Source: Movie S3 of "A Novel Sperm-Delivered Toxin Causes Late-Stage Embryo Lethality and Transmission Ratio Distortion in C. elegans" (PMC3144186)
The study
The authors study two neighbouring genes, peel-1 and zeel-1, in the nematode Caenorhabditis elegans. They ask how the genes act and how embryos develop depending on the peel-1 and zeel-1 genes of the embryo and its parents, partly by filming live embryos.

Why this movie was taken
It is the wild-type reference for two other movies of embryos from a peel-1/zeel-1 cross. It is a single greyscale panel of transmitted light that looks like Nomarski (DIC) optics; no fluorescent marker or colour is mentioned. One wild-type embryo is the subject. Part of another object is visible at the upper right, and the paper does not say what it is. Filming begins part-way through embryonic development. Images were taken every 10 min; 63 frames therefore span about 10.3 h. No clock or scale bar is visible in the two frames checked, and the caption gives no pixel size, imaging temperature or exact strain name.

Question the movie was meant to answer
How do the shape, internal appearance and movement of a wild-type embryo change over the filmed period?

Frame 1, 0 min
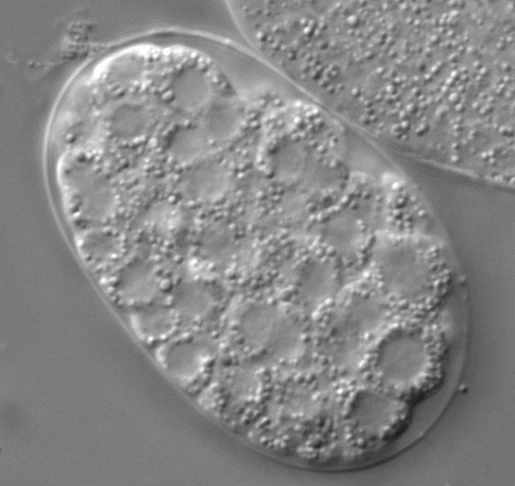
A *C. elegans* embryo is still in its proliferative phase, building the cell population that later morphogenesis will shape into a worm. A rigid eggshell and inner permeability barrier enclose it, so division partitions a fixed volume of maternal cytoplasm into ever smaller cells, fuelled by stored yolk and lipid. In this species, a nearly invariant lineage assigns fates early, gastrulation moves gut, germline and muscle precursors inward, and the epidermis later encloses and elongates the body while muscle begins to contract.

From other work, *peel-1* encodes a sperm-delivered toxin and *zeel-1* an antidote expressed by the embryo itself. Wild-type embryos carry both, so this film sets the normal timetable against which embryos from the cross can be judged.

Roughly twenty nuclei lie in this optical plane, seen as smooth discs because they exclude the refractile yolk and lipid granules crowding the cytoplasm. Their large size and the rounded blastomeres bulging into the fluid-filled space at one end suggest several dozen to about a hundred cells in total, probably around early gastrulation, though one plane cannot give a count or show cells ingressing. No epidermal sheet, pharynx, gut tube or body fold is recognisable yet, and the body axis cannot be assigned confidently.

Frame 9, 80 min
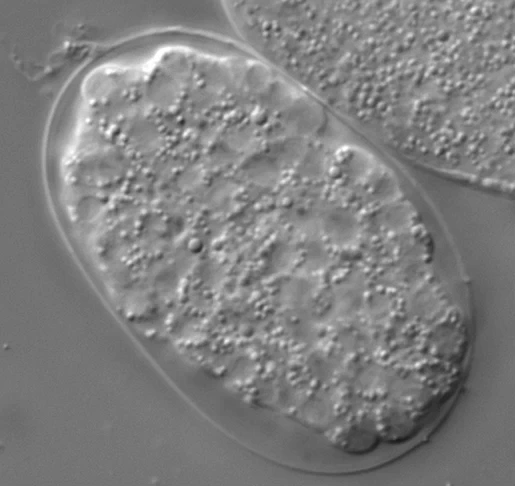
Successive cleavages are dividing the same volume of cytoplasm among many more, smaller cells. Nuclei that were large discs at the start are visibly smaller and more closely packed by 30–50 min, and by 80 min many are hard to distinguish. Each daughter inherits only part of its mother's yolk and lipid, so the granule rings that outlined the early blastomeres have broken into smaller clusters. With no growth, this is subdivision rather than enlargement; 10-min sampling catches the outcome, not individual mitoses.

The cell mass also shifts within its rigid shell: fluid gaps open at both ends by 40 min, then a broad one lies along one flank at 80 min. The margin there is smoother, while rounded cells still protrude at the ends. Gastrulation and early surface rearrangement are probably under way, but no ingressing cell can be followed, and whole-embryo shifting could contribute. No body fold or twitching is evident, so elongation has not visibly begun.

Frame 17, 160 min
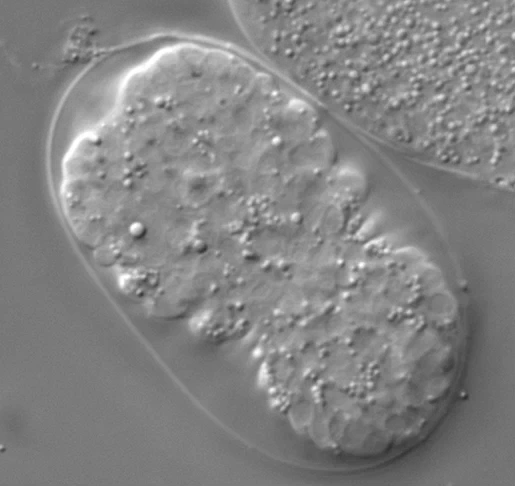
The embryo is moving from mainly subdividing its cells to shaping a body. The tissue at one end becomes finely cellular and granule-poor by about 120 min and stays so, while yolk and lipid granules remain denser in the middle and opposite half. This end is probably the head, where many small neuronal and pharyngeal precursors share little yolk; gut precursors typically retain more. A cleft between two lobes at this end is clear from 120 min and persists, perhaps as neighbouring head cells rearrange.

The trunk changes later and faster: its flanks become scalloped by 150 min, and by 160 min a distinct waist separates two rounded halves as fluid fills the space within the unchanged shell. Granule-bearing cells bulging along the waist may be epidermal cells preparing for or undergoing ventral enclosure, though no sheet edge is traceable. Cell rearrangement or local contraction could narrow the trunk, but rolling of the embryo may exaggerate the change. Elongation into a folded worm has not begun.

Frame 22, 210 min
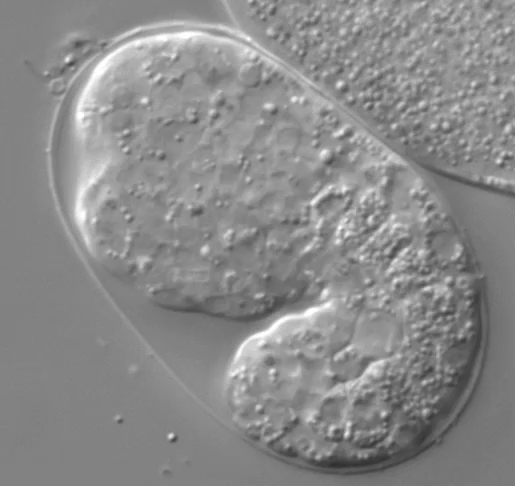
The embryo is bending into a comma shape and starting to elongate, with its shell fixing the space available. Until 180 min the waist pinches both flanks; by 190 min one flank has filled out against the shell, leaving a single notch that is probably ventral. That abrupt step is probably partly rolling or refocusing, so the earlier two-sided waist may not mean the trunk was constricting all round. From 200 to 210 min the notch deepens into a cleft and the tail curls toward the head.

The scalloped flanks have become smooth, consistent with an epidermis that has largely enclosed the body, although no closing edge is visible. In other work, circumferential actin bundles and myosin contraction in the epidermis squeeze the embryo longer and thinner; that probably drives this bend.

Granules now form a curved band along the trunk, probably the gut primordium. The large, clear cell beside it may be a germline precursor.

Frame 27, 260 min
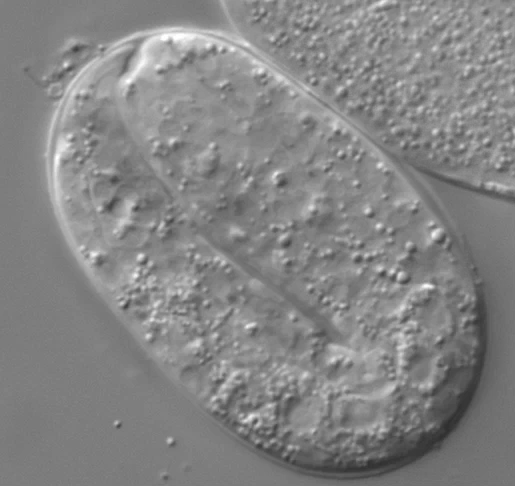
The embryo is elongating from the comma stage to about two-fold, lengthening without growing and so folding back on itself inside the fixed shell. The tail tip slides along the ventral side of the head, advancing steadily to 240 min, then covering much more ground by 250 min and reaching the front of the head at 260 min. The head narrows meanwhile, the open fluid space shrinks to a slit between the two arms, and this fold supports reading the earlier notch as ventral.

Narrowing coupled to lengthening fits the epidermal actomyosin squeeze proposed earlier. The granule-rich band, probably gut, now runs around the bend into the tail arm, so internal tissues are stretching with the skin.

Body-wall muscle usually starts twitching around this stage. Internal detail shifts between frames, but 10-min sampling cannot separate twitching from rolling. In other work, embryos without working muscle stall near two-fold, so continued elongation will be informative.

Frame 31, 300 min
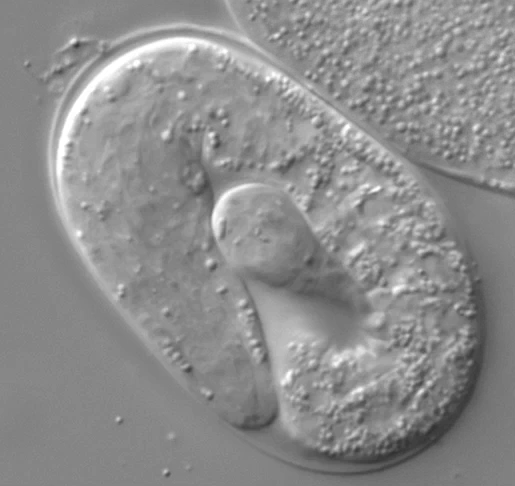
Body-wall muscle is now almost certainly working: the embryo takes up a different posture in every frame and has elongated beyond two-fold. At 270 min the tail arm no longer lies flat beside the head, and by 280 min the head curls across the end of the shell to meet it. At 290 min the head has swung back, while the tail is slender and hooked at its tip. By 300 min the head has slid round the end and down the opposite flank, with a blunt part of the posterior body, probably the tail, rising through the central space.

These reversals are hard to explain by passive rolling alone, though individual twitches remain unresolved. In other work, muscle tension transmitted through attachments to the epidermis drives elongation past two-fold, so this embryo has probably passed the stage where muscle-defective embryos stall.

The gut's granules flank a fine midline at 290 min, probably its forming lumen. Because loops leave the focal plane, exact body length cannot be measured.

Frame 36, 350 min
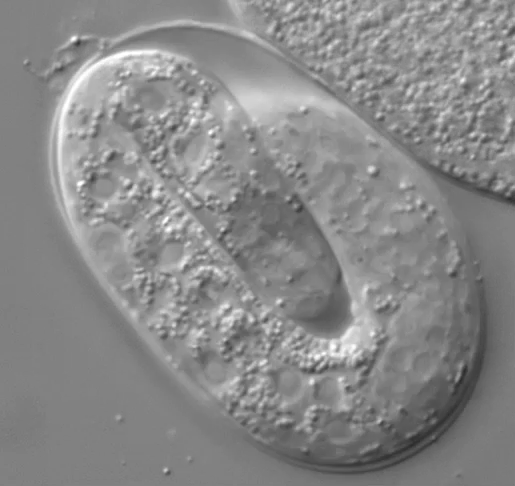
The embryo is past two-fold, elongating toward three-fold, and its muscles are probably driving it back and forth around its own coil. At 310–330 min the head lies along one flank with the granule-filled trunk doubled back in a third arm. By 340 min the head points the opposite way down the other flank, and by 350 min it has switched back. Traced from head to gut, the body winds in the same sense each time, as it did at 300 min, so the worm has probably slid about half a turn around its loops rather than flipped end for end, though 10-min sampling hides the path.

At 330 min a slender knob, probably the tail tip, appears beside the blunt central arm, so the blunt profile at 300 min may have been a body loop cut by the focal plane rather than the tail.

Large clear nuclei stand out among the granules by 350 min, consistent with intestinal cells retaining yolk and lipid. Granule-poor tissue meets them sharply at the bend, perhaps the pharynx–gut junction. Continued lengthening and these reversals support working muscle coupled to epidermis.

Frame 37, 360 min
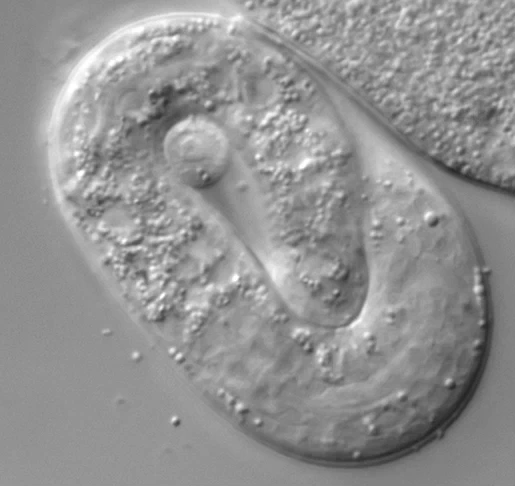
The embryo has slid around its own loop again and is probably close to three-fold. The head still runs down the same flank, but its granule-poor tissue now extends around the bend, and the boundary with the granule-filled gut has moved from the bend to the opposite flank. With the head tip lying nearer the bend and the coil wound in the same sense as before, this suggests backward sliding driven by body-wall muscle.

The gut-bearing trunk now curves around the far end, closing most of the fluid space there, and returns as the central arm. Beside that arm, a slender, nearly granule-free part of the body is cut in round cross-section. It is probably the tail, which extends beyond most of the gut, turned across the focal plane; so the visible loops underestimate body length.

Fine curved lines follow the head's bend and may mark the lengthening pharynx or its boundary, though a tilted view of the body wall could also produce them.

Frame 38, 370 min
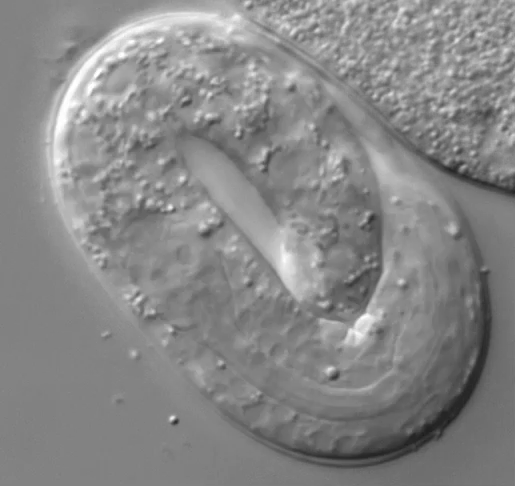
The embryo has turned or slid further under body-wall muscle power, exposing a clearer view of its probable pharynx. Fine, nearly parallel lines now sweep through the granule-poor head tissue around the bend. They could be the pharynx's margins or its lumen, and their greater continuity strengthens the earlier pharynx reading over a tilted body wall. In other work, pharyngeal precursors polarise around a midline and connect to the mouth and gut, but that wiring is not visible here.

The head tip has drawn slightly toward the bend, and granule-poor tissue reaches farther along the opposite flank, consistent with continued backward sliding. Small round nuclei show in that tissue, perhaps neuronal or pharyngeal, so rolling could also have moved gut out of the focal plane; the fewer granules need not mean yolk was consumed.

The probable tail section is gone, leaving a fluid slit between the arms. The tail has moved out of plane, so a length change cannot be judged.

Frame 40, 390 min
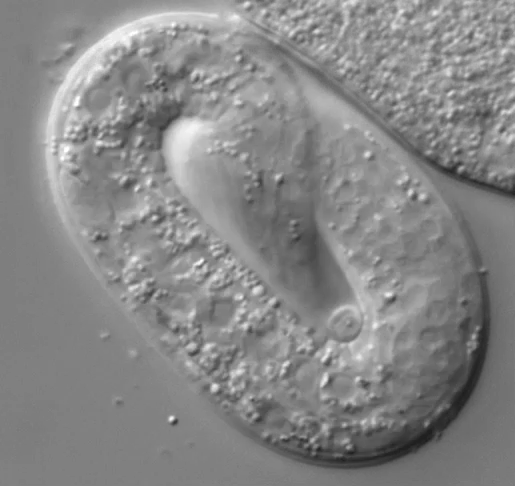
The embryo is shuttling and turning within its shell, driven by body-wall muscle, rather than gliding steadily one way. By 380 min the granule-poor head and pharynx region reaches much farther along the flank opposite the head, and its fine parallel lines lie beyond the bend, consistent with further backward sliding. By 390 min that shift has reversed: granule-rich gut, with large clear nuclei, fills that flank and reaches the bend, while tissue crowded with small nuclei, probably neurons and epidermis, occupies the head's flank. Forward sliding probably contributed, though rolling could also have brought gut into view. The gut's return supports the earlier caution that its granules had been displaced, not consumed.

A smooth part of the body now crosses the central space out of focus. Beside the bend, a small ringed disc is probably the thin tail cut across, although a shed cell could look similar. If it is tail, its slenderness fits a body near three-fold, but total length still cannot be traced.

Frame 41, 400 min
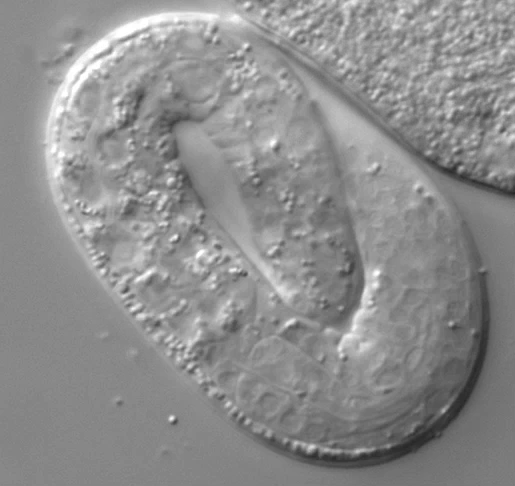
The embryo has slid or turned back again under body-wall muscle power, reversing the previous shift and bringing its pharynx into its clearest view so far. Granule-poor tissue once more fills the bend and reaches onto the flank opposite the head, where it meets the granule-packed gut at a curved boundary. Just ahead of that boundary, a rounded outline holds several clear nuclei and a fine line. It is probably the pharynx's terminal bulb with its forming lumen, and it leads into the parallel lines sweeping around the bend toward the head. This strengthens the earlier pharynx reading, and suggests the organ is taking on its bulbed shape; better focus, rather than new growth, may explain its sudden clarity.

The central arm is now in focus and carries scattered granules, so it is probably a posterior loop still containing gut. The ringed disc has disappeared, consistent with a moving tail section but not proof of it. Further elongation cannot be measured.

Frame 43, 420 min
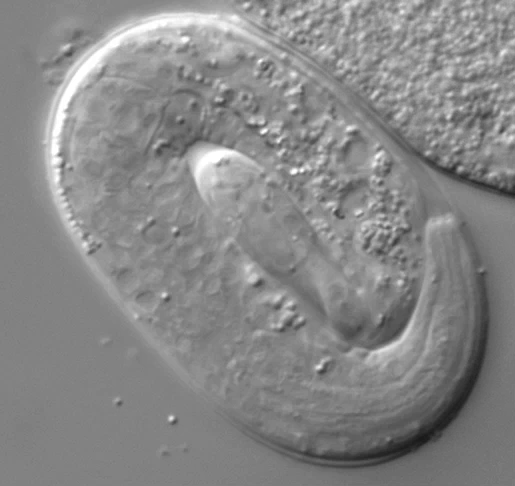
The embryo has slid further backward around its loop under body-wall muscle power, and its head is now a slender, tapered tube. By 410 min granule-poor tissue fills the flank opposite the head. The probable terminal bulb, with its clear nuclei, lies beyond that flank at the far bend, just ahead of the gut. The head tip shifts much less toward the near bend, so part of the head was probably curled out of plane at 400 min; rapid stretching of the pharynx is less likely.

By 420 min the head ends in a squared tip, probably the mouth, with fine lines running lengthwise from it. These may be the pharyngeal lumen, pharynx margins or sensory processes. Gut with large clear nuclei occupies the arm beside the head, while a slender, nearly granule-free section lies in the central space, probably the tail doubled back. This slimness and extra folding fit at least three-fold elongation. Cuticle secretion may be starting, but cannot be confirmed.

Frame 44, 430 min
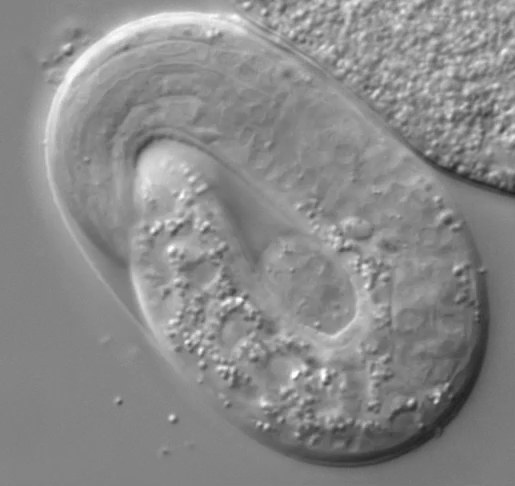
The embryo has travelled about half a turn around its loop within 10 min, so body-wall muscle is now moving nearly the whole worm through the shell. The head's fine, parallel lines, probably pharynx margins or lumen, now sweep around the opposite bend, and its front end fades out of focus beneath a gut-bearing arm. Granule-poor tissue follows along one flank, then gut fills the other bend and folds back over the head. From head to gut, the body winds in the same sense as before, which favours sliding around the coil, forward or backward, over an end-for-end flip.

Three or more body sections overlap in depth, consistent with at least three-fold length. Large clear nuclei among the gut's granules show that it still holds abundant yolk and lipid. The rounded, nearly granule-free profile in the central space is probably tail or a posterior loop cut obliquely, so its width is not evidence of thickening.

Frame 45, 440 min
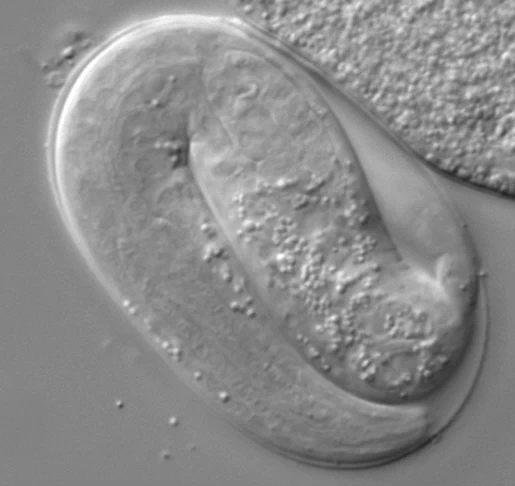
The embryo has probably slid forward around its coil under body-wall muscle power. At 430 min its head faded beneath the gut-bearing arm, partway along one flank. Now the head runs the length of that flank, and its blunt tip, probably the mouth, lies at the far bend with fine lengthwise lines behind it. Traced from head to gut, the body still winds in the same sense, and the start of the gut has moved forward too, into the central arm, so an end-for-end flip is less likely.

Just ahead of the gut, granule-poor tissue holds a short wavy line, possibly the lumen of the pharynx's terminal bulb, though the overlapping arms make continuity with the head uncertain. The sparse granule rows edging the head arm may be lipid in epidermal cells.

The gut remains granule-rich, and a smooth posterior section turns back beside it. Three arms fit roughly three-fold length, but further elongation cannot be measured.

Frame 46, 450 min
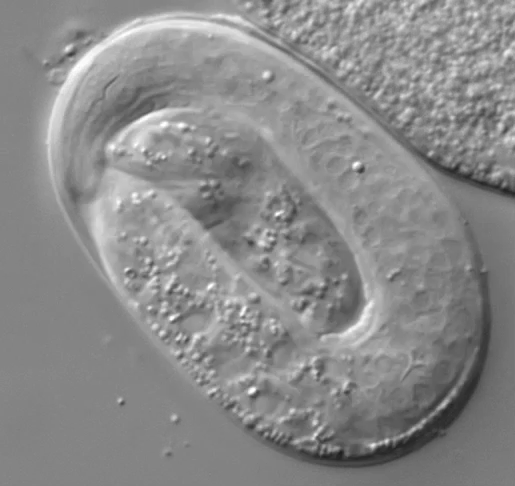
The embryo has probably slid backward about half a turn around its coil under body-wall muscle power. The blunt head tip, at the far bend at 440 min, now lies just past the opposite bend, and the front of the gut has moved the same way, out of the central arm and into the far bend. The head-to-gut order still winds in the same sense, which argues against an end-for-end flip, although 10-min sampling cannot exclude forward travel the longer way round.

Granule-poor tissue now runs unbroken from the tip to the gut, resolving the continuity left uncertain at 440 min. Just ahead of the gut, a sharp three-pointed mark is probably the terminal bulb's lumen, perhaps with its grinder beginning to form. In other work, this lumen is three-rayed and becomes cuticle-lined late in embryogenesis, so the mark hints at cuticle secretion without proving it. The lines behind the mouth may be the lumen too, or compression folds in the bending head.

The gut still holds abundant yolk and lipid and doubles back into the centre, fitting at least three-fold length.

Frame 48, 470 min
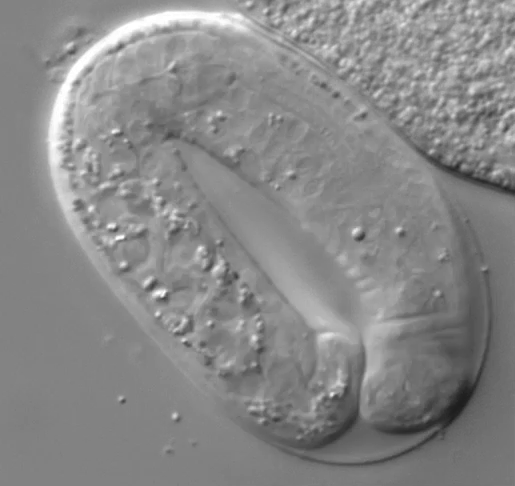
The embryo has turned around inside its shell under body-wall muscle power, and this time its winding sense has reversed. At 460 min the head still curves around the same bend, while the posterior loop has left the central space, out of the focal plane. By 470 min granule-poor head tissue lies on the same flank but leads the opposite way, and the start of the gut has moved to the other bend. At the far bend the body ends in a broad lobe, sharply creased across and nearly as wide as the trunk. This is probably where the head folds out of the focal plane, since the true tip tapered at 420 and 440 min. Sliding around one coil cannot do this alone; the worm probably doubled back on itself, or slid while rolling over. In other work, embryos flip between dorsal and ventral coiling, often within 10 s (PMC9448323), so many turns could pass unseen between frames.

The three-pointed mark reappears just ahead of the gut, beside a rounded outline, strengthening the terminal-bulb reading.

Large nuclei now flank a pale, granule-free stripe in the gut, fitting paired intestinal cells facing a midline lumen. Their sparser granules may reflect the new focal plane, not yolk use.

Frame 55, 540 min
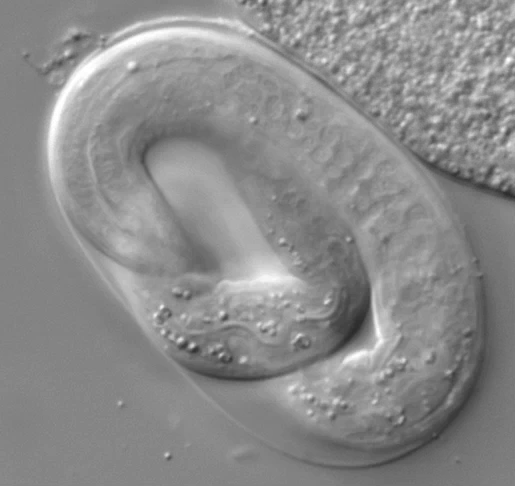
The embryo is now a slender worm coiling under body-wall muscle power, while its feeding tract matures. It adopts a new posture in every sampled frame. By 490 min the head-to-gut order again winds as it did before 470 min, so that reversal did not last. By 520 and 540 min the body crosses over itself in tight, narrow loops. This fits at least three-fold length, although out-of-plane loops prevent measurement of further elongation.

At 490 min the three-pointed mark sits inside a clear oval outline, with a fine line leading away. This is the strongest view yet of the pharynx's terminal bulb, its lumen and perhaps a forming grinder. At 530 min a long, continuous line runs down one arm and around the bend, probably the pharyngeal lumen. Its sharpness may reflect a cuticle lining, but focus also matters.

The intestinal lumen, a pale stripe at 470 min, appears as a winding line between large nuclei at 500, 530 and 540 min. Bending or shortening of the gut could throw it into curves; active gut contractions are not shown. Remaining granules indicate that yolk and lipid persist.

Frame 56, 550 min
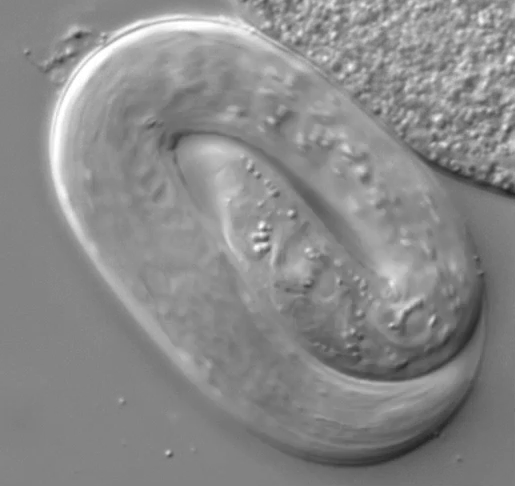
The embryo has slid or turned around its coil again under body-wall muscle power, bringing its maturing pharynx into sharp focus. The inner bend, which held granule-rich gut with a winding lumen at 540 min, now holds a rounded bulb containing a thick, refractile three-armed mark. Beside it, granules and a large clear nucleus in the central arm are probably the front of the gut. This placement strengthens the terminal-bulb reading, and the mark's crisp, thick arms fit a cuticle-lined lumen and a forming grinder, the plates that will crush food after hatching. Better focus could exaggerate the apparent maturation, and pumping cannot be judged from one frame.

The outer arm now wraps broadly around both ends of the shell. Fine lengthwise lines at its bends may be body-wall muscle, cuticle ridges or compression folds where the focal plane grazes the surface. Its sparse granules need not mean yolk use, and because the head tip cannot be traced, the direction of travel is uncertain.

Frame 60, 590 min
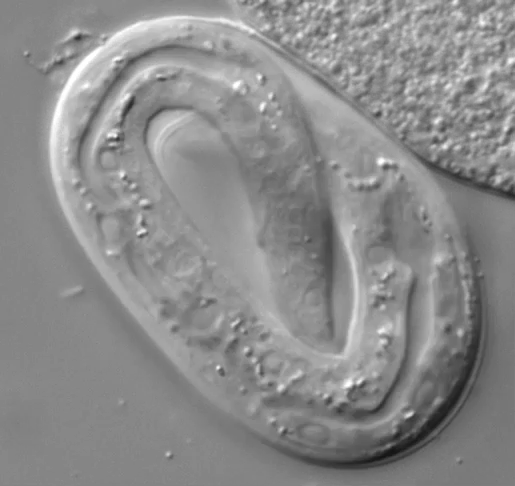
The embryo keeps coiling under body-wall muscle power, while its gut seems to open into a wide internal channel. At 570 min the tapered head tip lies at one bend, with the pharyngeal lumen curving back from it. A three-armed mark, again probably the terminal bulb, sits at the opposite bend, and granule-bearing gut follows. This mouth-to-gut order supports the earlier pharynx reading. By 580 min the posterior body crosses over itself, and at 590 min it has rearranged again.

At 580 and 590 min a clear, winding channel follows the bends, much broader than the thin gut line seen at 540 min. Granules and large round nuclei lie on both sides, so it is probably the intestinal lumen between paired gut cells; a body-cavity space or a favourable focal plane could contribute. Swallowed or secreted fluid might have widened it, but neither pumping nor fluid entry is visible. Remaining granules suggest that yolk or lipid persists, and the embryo has not hatched.

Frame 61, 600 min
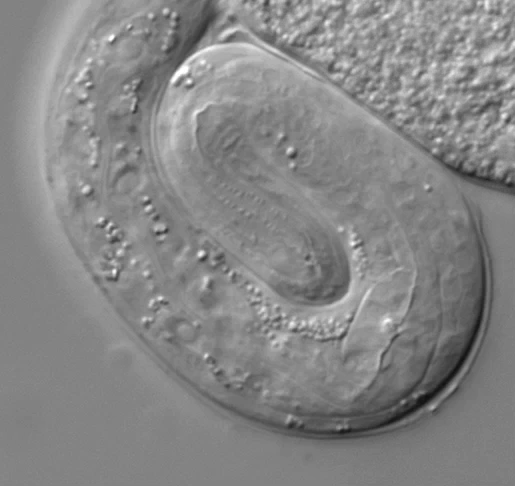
The embryo is hatching, probably posterior part first. Between 590 and 600 min its body broke through the enclosure that had fixed its space throughout the film. A gut-bearing stretch, with granules and large nuclei, now runs out beyond one end of the former shell, while the granule-poor part stays doubled back inside. A thin, separated outline beyond the inner bend and a small fold near the exit are probably loosened and torn shell. In other work, the protease HCH-1 digests the eggshell (PMC2824743); body-wall muscle probably supplies the push. Neither the moment of rupture nor the leading tip is visible.

At the inner bend the rows of gut granules stop, and a refractile spot and wavy lines lie just ahead of them. This is probably the pharynx–gut junction and nearby lumen. The head therefore probably lies in the coil still inside, and the stretch outside is more posterior. Fine rows of dots along the innermost loop may be patterned cuticle, or dense bodies anchoring the body-wall muscle's filaments.

Only thin lengthwise lines remain in the gut-bearing arm, so the broad channel at 590 min was probably transient or a focal effect, not lasting lumen widening. Granules show that yolk or lipid persists at hatching.

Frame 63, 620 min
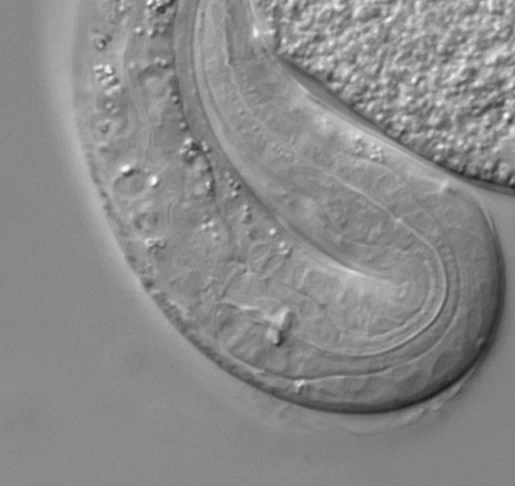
The young worm is uncoiling out of its broken shell, its head apparently last to leave. At 610 min the gut-bearing arm still leads out of the shell. The refractile mark, probably the terminal bulb's grinder, lies in the folded part inside. From there a granule-poor arm, probably the head, loops over and tapers back into the closed end, fading out of focus beneath the trunk. By 620 min that extra fold is gone: both arms of one hairpin run out past the open end, and only the bend remains, with loose wrinkled remnants outside it, probably torn shell. The head was thus probably drawn or swung out through the same opening within 10 min. Body-wall muscle probably drove this release, with little confinement left to keep the worm coiled.

At 620 min the pharynx and gut trace the body clearly. Just past the granule-rich gut lies the thick refractile mark, and from near it a long line rounds the bend into the granule-poor arm, probably the pharyngeal lumen. This order supports the posterior body emerging before the head, but both ends lie out of view, so complete hatching and feeding cannot be confirmed.

